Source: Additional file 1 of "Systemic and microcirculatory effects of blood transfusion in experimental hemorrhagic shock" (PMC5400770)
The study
The authors bleed anaesthetised, mechanically ventilated sheep in three steps of 5-10 mL/kg, 30 min apart, then return the shed blood. They follow whole-body and gut oxygen and CO2 metabolism and film small vessels in the intestinal mucosa, intestinal serosa and sublingual mucosa; sham sheep are not bled.

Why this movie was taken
The sublingual mucosa was filmed continuously while the shed blood was rapidly reinfused (about 2 min), starting from the end of the bleeding period. It is a single greyscale view from a handheld sidestream-dark-field (SDF) camera, without added dye; in this method red blood cells look dark because haemoglobin absorbs the light, so vessels are seen through the cells they contain. Black side borders are not part of the image. Segments of the recording were cut and edited together, so playback is not continuous; the label at lower left gives actual time, from 0' to 160". No scale bar is shown.

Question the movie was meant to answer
What happens to the sublingual small vessels and the blood flow in them while shed blood is reinfused, and on what time scale?

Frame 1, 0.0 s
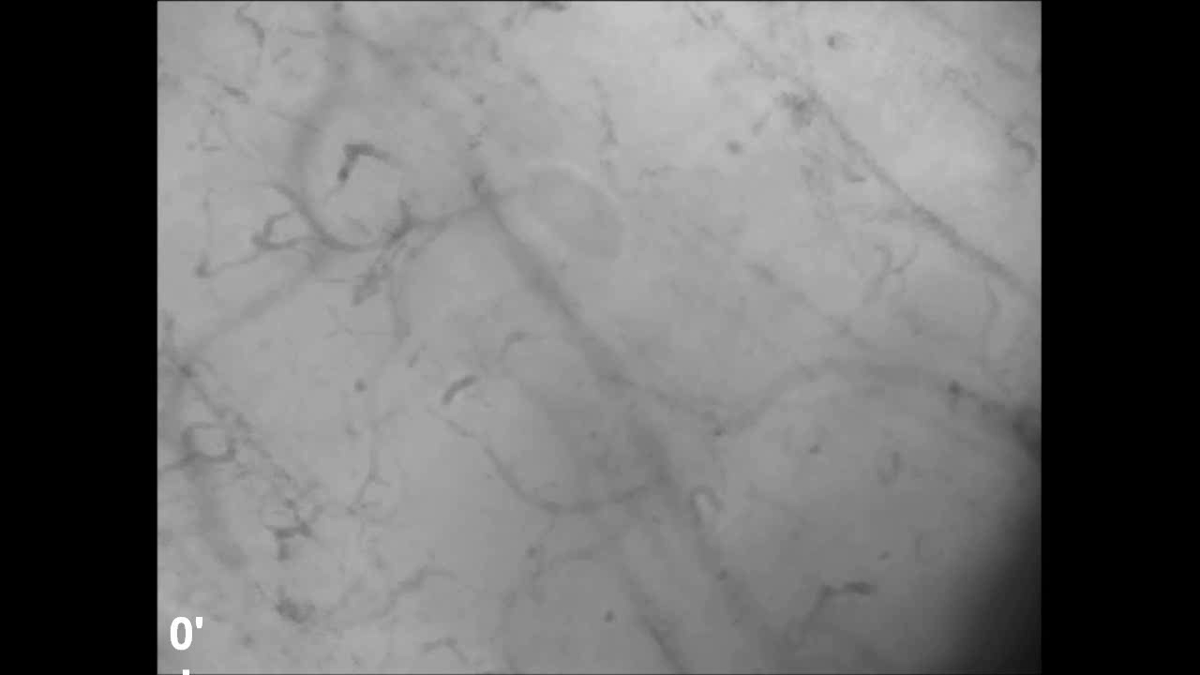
The sublingual mucosa is fed by arterioles that branch into capillaries, many of them looping up toward the epithelium, which drain into wider collecting venules. Red cells normally stream through most of these capillaries, keeping every patch of tissue within a short diffusion distance of oxygen. Because haemoglobin supplies the contrast, a capillary carrying only plasma, or one that has emptied, is invisible here even though its endothelial tube is still present.

At the end of bleeding, this bed is poorly filled with red cells. The larger vessels, probably mostly venules, remain as faint, blurred trunks, while the capillaries survive as short broken segments and isolated loops, with broad stretches of tissue between them showing no red cells at all. In haemorrhage generally, sympathetic and hormonal vasoconstriction and low driving pressure divert flow away from such beds, and fluid drawn in from the tissue dilutes the remaining cells; both probably contribute here. Some trunks may also look pale because they lie deeper than the focal plane, and a single frame cannot show whether the visible cells are moving or stalled.

Reinfusion will restore volume, pressure and red cells together, testing whether these silent capillaries can be refilled and how quickly.

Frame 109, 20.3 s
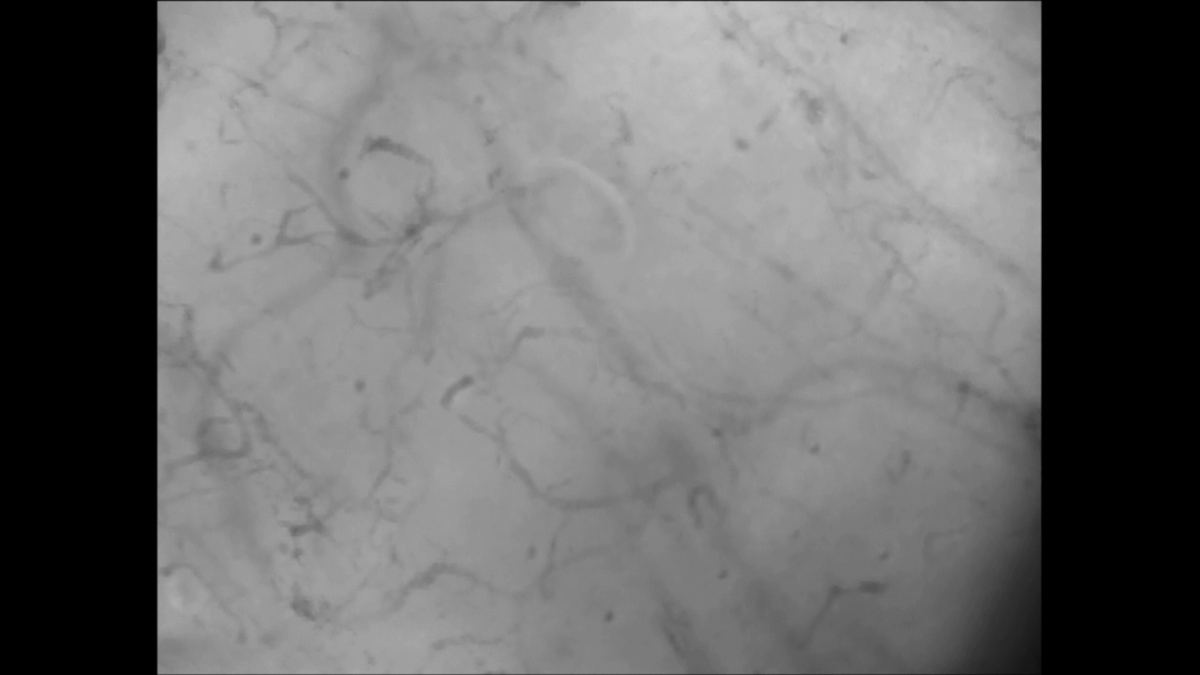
Red cells are beginning to re-enter a few of the silent capillaries, while the bed as a whole is far from restored. Near the centre, a capillary that was only a short fragment now forms a longer thread, and in the lower part of the bed another has darkened and extended toward its neighbours. These gains build gradually, without a cut. The tubes were therefore probably open but carrying mostly plasma. The label shown at the start, 0, has gone and no later one has appeared, so the movie does not say whether reinfusion has begun; a baseline fluctuation in inflow would explain this equally well.

The larger trunks have not filled to match, and one has become more blurred. The mucosa also slides slowly under the probe, so a slightly shallower focus or lighter contact could add to the capillary gains. A dark comma near the centre, a horseshoe-shaped mark in the lower part and several round dots stay put while the mucosa slides past, so they lie on the optics and are not vessels. Broad areas still lack visible red cells, and flow speed cannot be judged from these frames.

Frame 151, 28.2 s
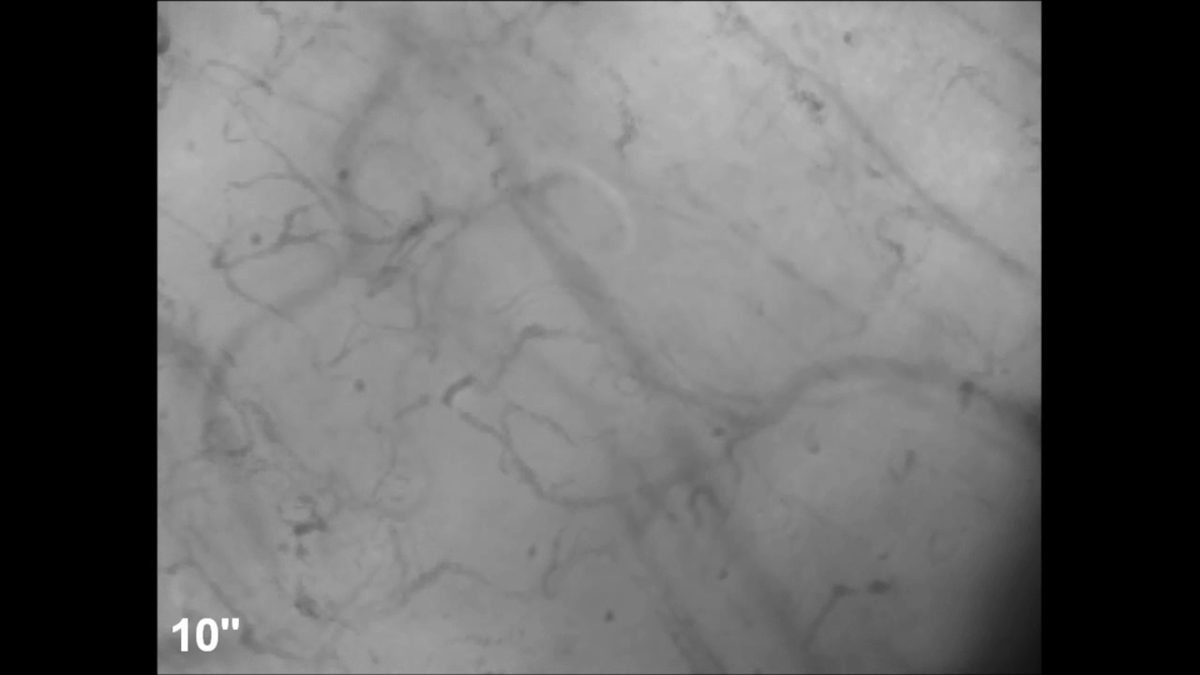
Ten seconds into reinfusion, by the movie's own label, the larger vessels have begun to fill with red cells. The bed barely changed until the last step, where the recording cuts to a later segment, so the filling itself is not seen. The diagonal trunk through the centre, the curved vessel it meets and the long trunk at the upper right are now darker and more continuous, the curved vessel by roughly half in contrast, probably because returning volume raises pressure and inflow.

Capillaries change unevenly. Fine threads and arcs appear in the upper left, and a branch near the centre now forms a loop, while a dark segment beside the upper-left junction has vanished and a ring at the left edge has faded. Red cells are probably being redistributed and stalled ones possibly flushed out, although a deeper focus could also sharpen trunks and fade superficial capillaries.

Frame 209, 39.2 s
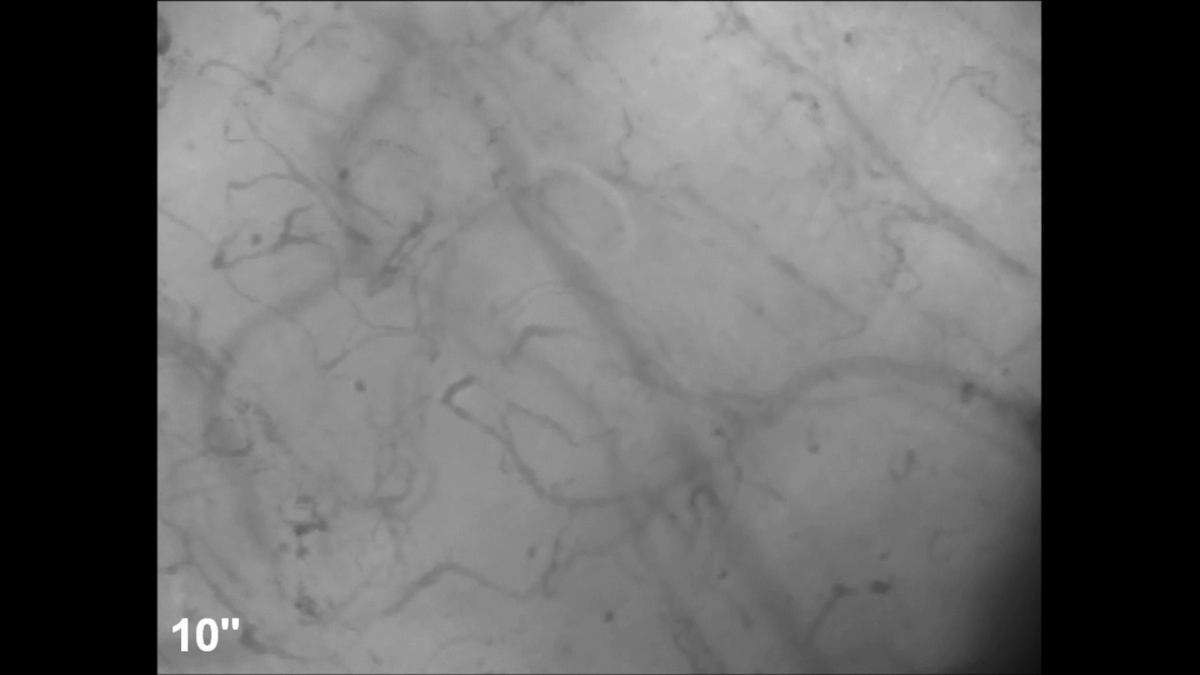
Individual capillaries are gaining and losing red cells while the larger trunks hold roughly the filling they had, so early reinfusion has not yet restored the bed evenly. Beside the upper-left junction, an arched capillary keeps its column but loses the beads of red cells in the limb descending from it. Just below, broken pieces join into a continuous thread. Later, the tortuous capillary beside the upper-right trunk lengthens from a fragment, while the arc next to it empties, and a hooked loop stands out in the lower left.

Two dense clumps, one above centre and one beside that trunk, thin. The one above centre spreads into a fine thread within a few seconds, and shorter pieces then reappear along the same path. Packed, slow red cells there are probably being dispersed or carried onward as driving pressure rises. Gains and losses in neighbouring capillaries suggest red cells are being redistributed, although small focus shifts could contribute. Vessels that vanish may hold only plasma rather than being closed. Wide areas still lack visible red cells, and the label stays at 10 seconds, so this is still an early stage.

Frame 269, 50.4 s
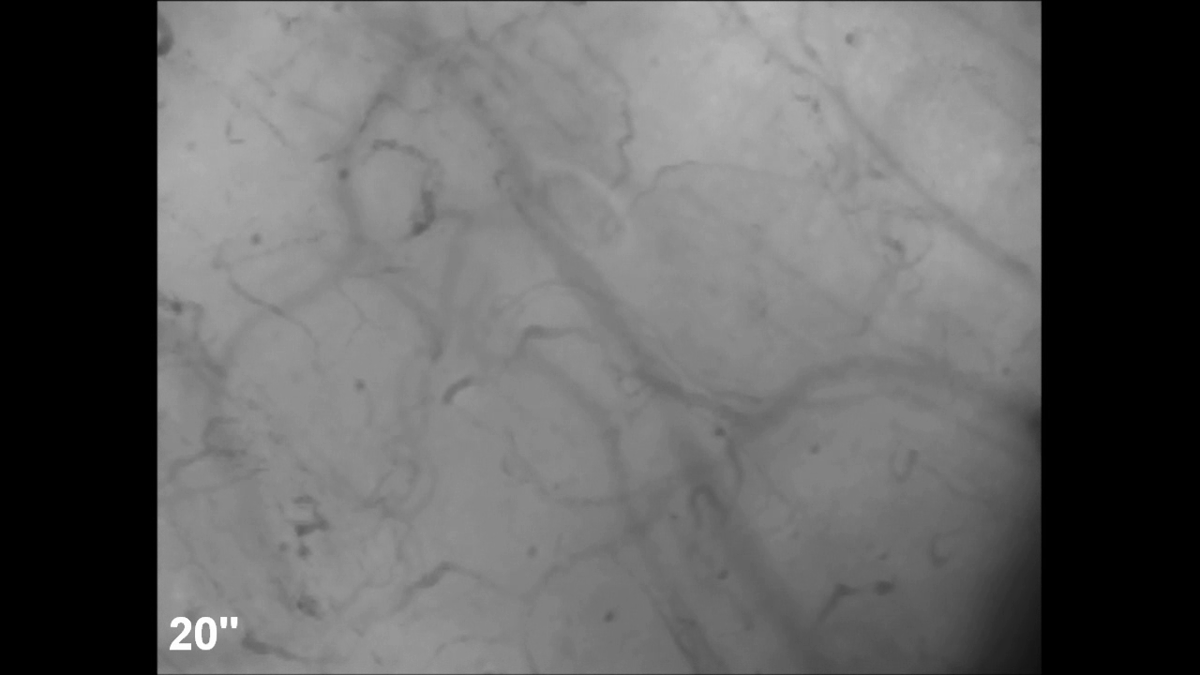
By 20 seconds of reinfusion, the wider vessels carry more red cells than the capillaries beside them: filling has reached the trunks and their connections without restoring even capillary perfusion. At the cut to this segment, the trunks around the upper-left tissue islands join into a more continuous network, while the branching capillaries beside them largely vanish, and the total length of sharply visible columns falls by roughly 40%. A ring-shaped capillary there now holds a dark column, and a fine arch has appeared right of the upper centre.

Within the segment, red cells slowly leave some capillaries. The ring's lower tail thins and disappears over several seconds, leaving a dense clump on one side, and the inner limb of the long central loop fades late. Emptying this slow suggests near-stagnant columns draining, with plasma or sparse cells replacing them, perhaps as pressures redistribute between branches. Deeper focus could favour trunks over capillaries and probably explains part of the fall, but nearby threads staying sharp argues against focus alone. Flow speed remains unmeasured.

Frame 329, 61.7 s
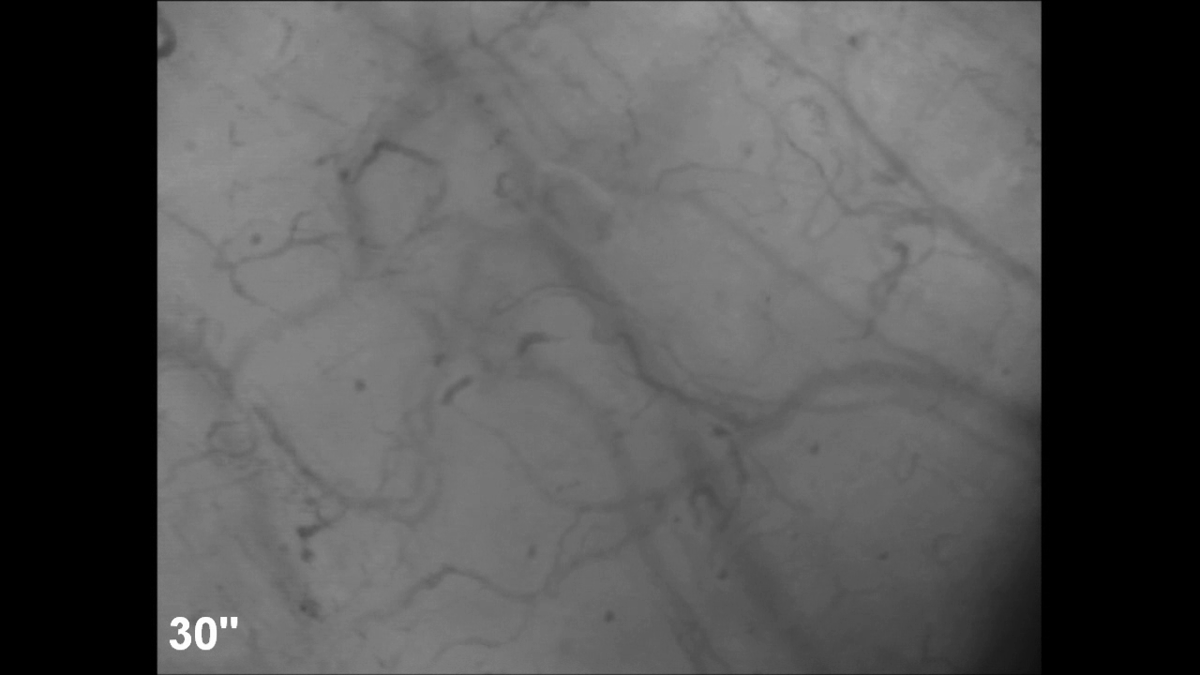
By 30 seconds of reinfusion, red cells are reaching the capillaries in longer, connected columns, the clearest capillary recovery so far. This first appears at the cut to the new segment. A continuous capillary now borders the lower-left tissue island, another winds across the lower centre toward the trunks, and the tortuous capillaries beside the upper-right trunk have filled. The ring's dense clump has gone while its opposite side has filled, so packed cells there have probably been carried onward as driving pressure rises.

Recovery remains uneven. The winding capillary in the upper centre has largely lost its column and the lower-right clumps have disappeared, while a short dark segment under the central trunk still stands alone, perhaps slow or stalled. The equally dark comma near it is a fixed mark on the optics and says nothing about flow. Within the segment the new paths hold, with only a fine central arc becoming clearer. A shallower focus could help reveal capillaries, and the general darkening may be exposure, so I do not read it as more haemoglobin. Flow speed remains unmeasured.

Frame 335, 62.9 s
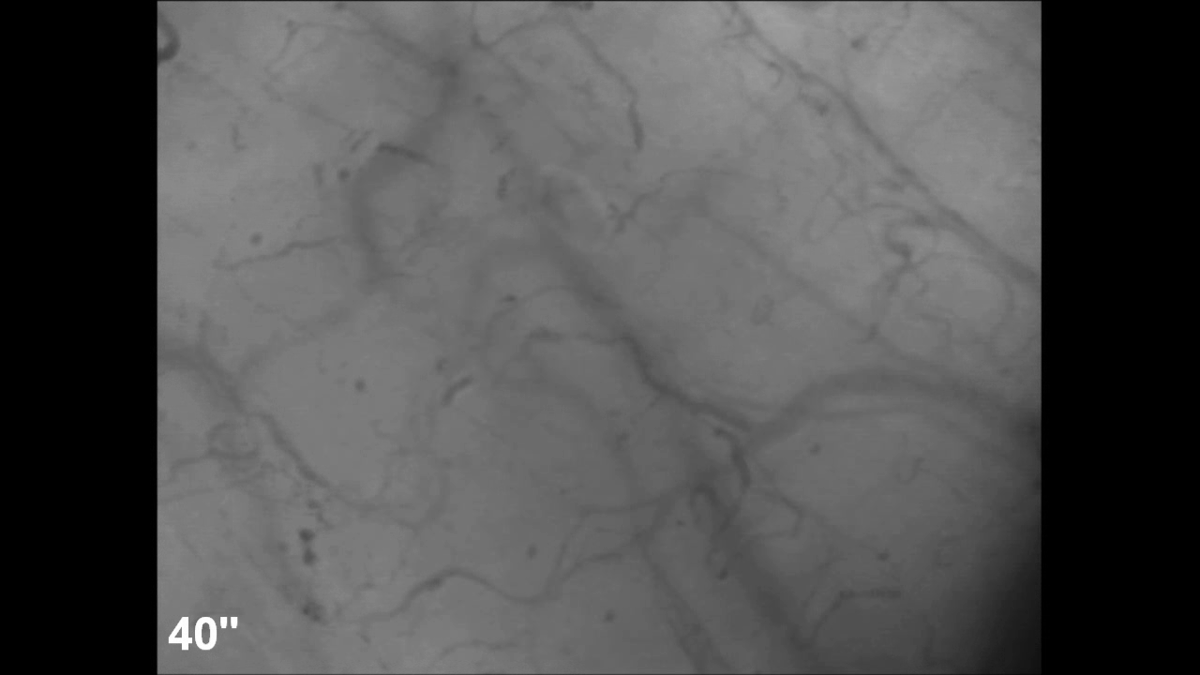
By 40 seconds of reinfusion, red cells are entering further capillary branches, and one column that stood alone has joined a path. The short dark segment under the central trunk now continues as a thread running to the diagonal trunk, whose edge is lined by a dark, continuous capillary. Rising pressure would plausibly set a slow column moving, or fill the plasma-carrying stretches on either side of it.

The tissue below the curved vessel, which held only faint threads, now has a clearer forked capillary beside the trunk junction, and the segment farther out is visible again. Red cells also fill the capillary descending through the upper centre and fine loops near the upper-right trunk.

Other paths lose cells: the winding capillary beside that trunk has largely vanished. This suggests continued redistribution rather than uniform recovery. The exchanges appear at the cut, so their speed is unknown; the clearer detail just afterwards comes from the transition between segments ending, not from further filling.

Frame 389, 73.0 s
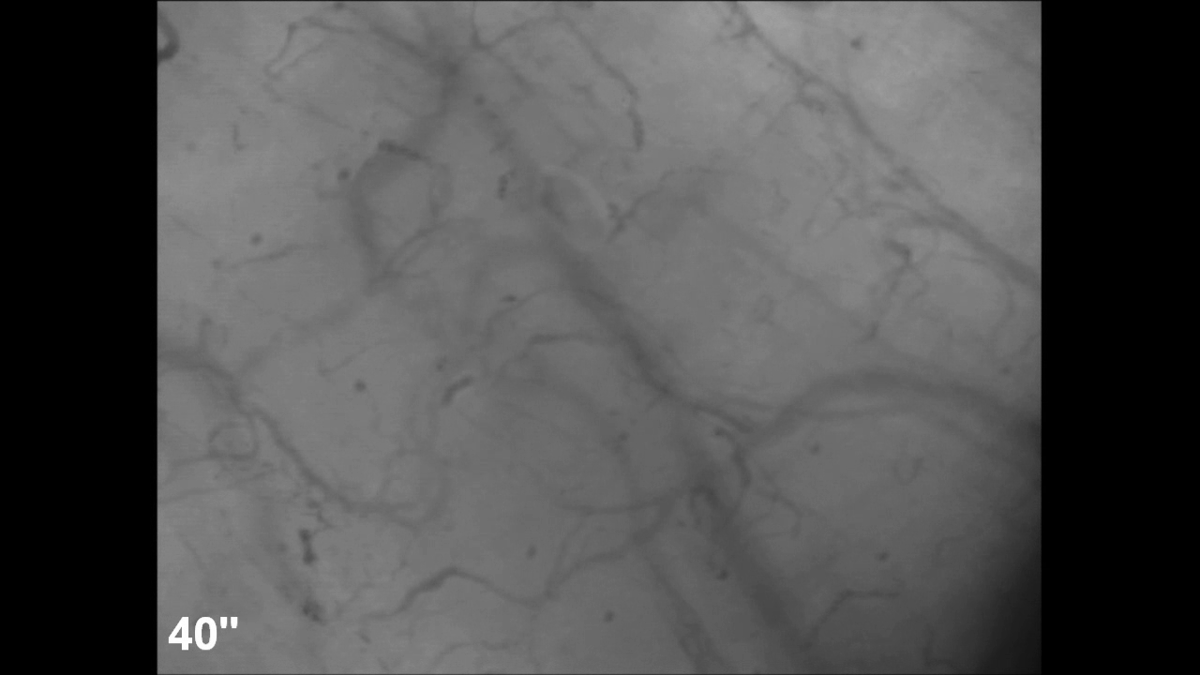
Within this segment, red cells are passing through some capillaries in intermittent trains, so those paths are in use but not steadily supplied. Beside the upper-right trunk, the angular, hooked capillary fills, nearly empties, fills densely again about three seconds later and then loses its column, all within about eight seconds of playback. As it empties, the clump where it meets the trunk darkens and then thins, as if the packed cells had moved along the loop into it. Columns alternating with plasma-rich gaps would explain this, as inflow and branch resistance fluctuate. Neighbouring vessels do not change together, which argues against focus.

Elsewhere the paths are steadier: the upper-left capillary loop and the vessel bordering the tissue island below it stay continuous, and the lower-left island's border stays filled throughout.

This turnover weakens my earlier cut-to-cut readings: some capillaries I called emptied or newly filled may only have been caught between trains.

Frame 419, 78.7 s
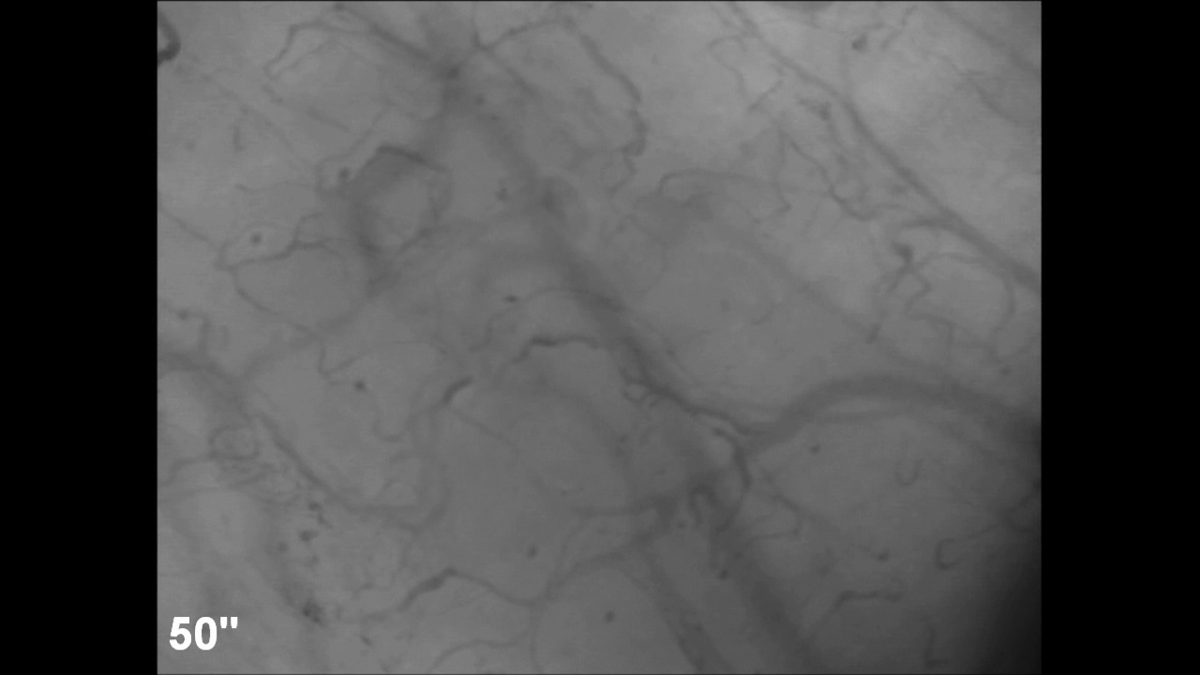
By 50 seconds of reinfusion, red cells reach more of the capillary network than at any earlier stage, joining former fragments into connected paths, with about a quarter to a third more visible column length than at 40 seconds. The gain appears at the cut. A branched network now fills beside the upper-right trunk, and an upper-left capillary loop encloses a tissue island and continues toward the vessel below. The thin arch right of the upper centre is clearer again, and the capillary under the central trunk is now a thick, dark column. Returning pressure and cells are probably supplying branches that carried mainly plasma. Shallower focus could help, but the curved trunk remains as dark as before.

Below that trunk, a long thread runs from the junction, its downward branch has filled, and a hooked capillary stands out farther away. The hook's column halves for about a second, then returns densely, so its supply is still intermittent.

Recovery is incomplete: the dense clump beside the lower-left island has shrunk by about half, probably as packed cells dispersed, and fine branches still come and go. Flow speed remains unmeasured.

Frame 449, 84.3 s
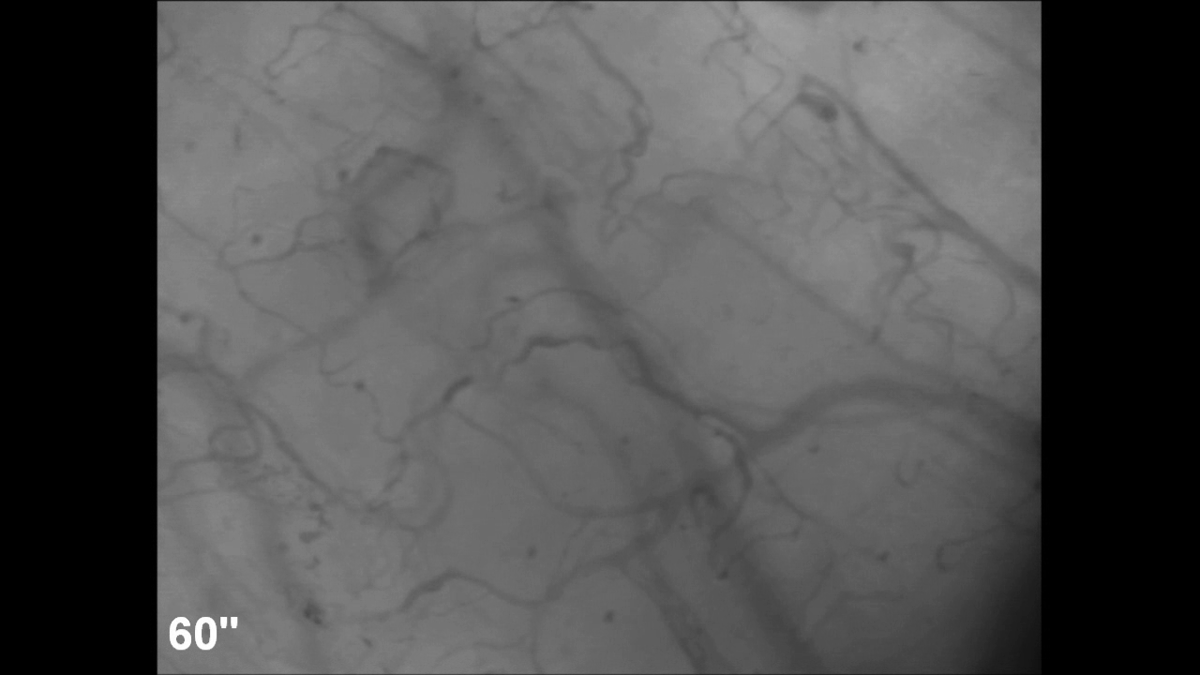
At 60 seconds of reinfusion, red cells occupy longer, more joined-up capillary paths, about a fifth more column length than at 50 seconds, and most stay filled through the segment, suggesting steadier supply than the earlier intermittent trains. The gains appear at the cut. The winding capillary in the upper centre now extends farther toward the central trunk, and several fine branches converge on the upper-right trunk, which would fit a collecting venule. Sharper focus may contribute there.

At that trunk the route of the cells has changed. Its upper part has thinned to a faint line, while the angular capillary beside it, filled only in pulses at 40 seconds, is now outlined continuously and ends in a large dense plug next to the trunk. The plug holds its place through the segment. It may be packed, slow cells in a side branch, or a vessel turning down into the tissue and seen end-on.

Below the curved trunk, the far hooked capillary keeps a strong column along both limbs, while the smaller hook nearer the trunk is pale, so supply is still uneven.

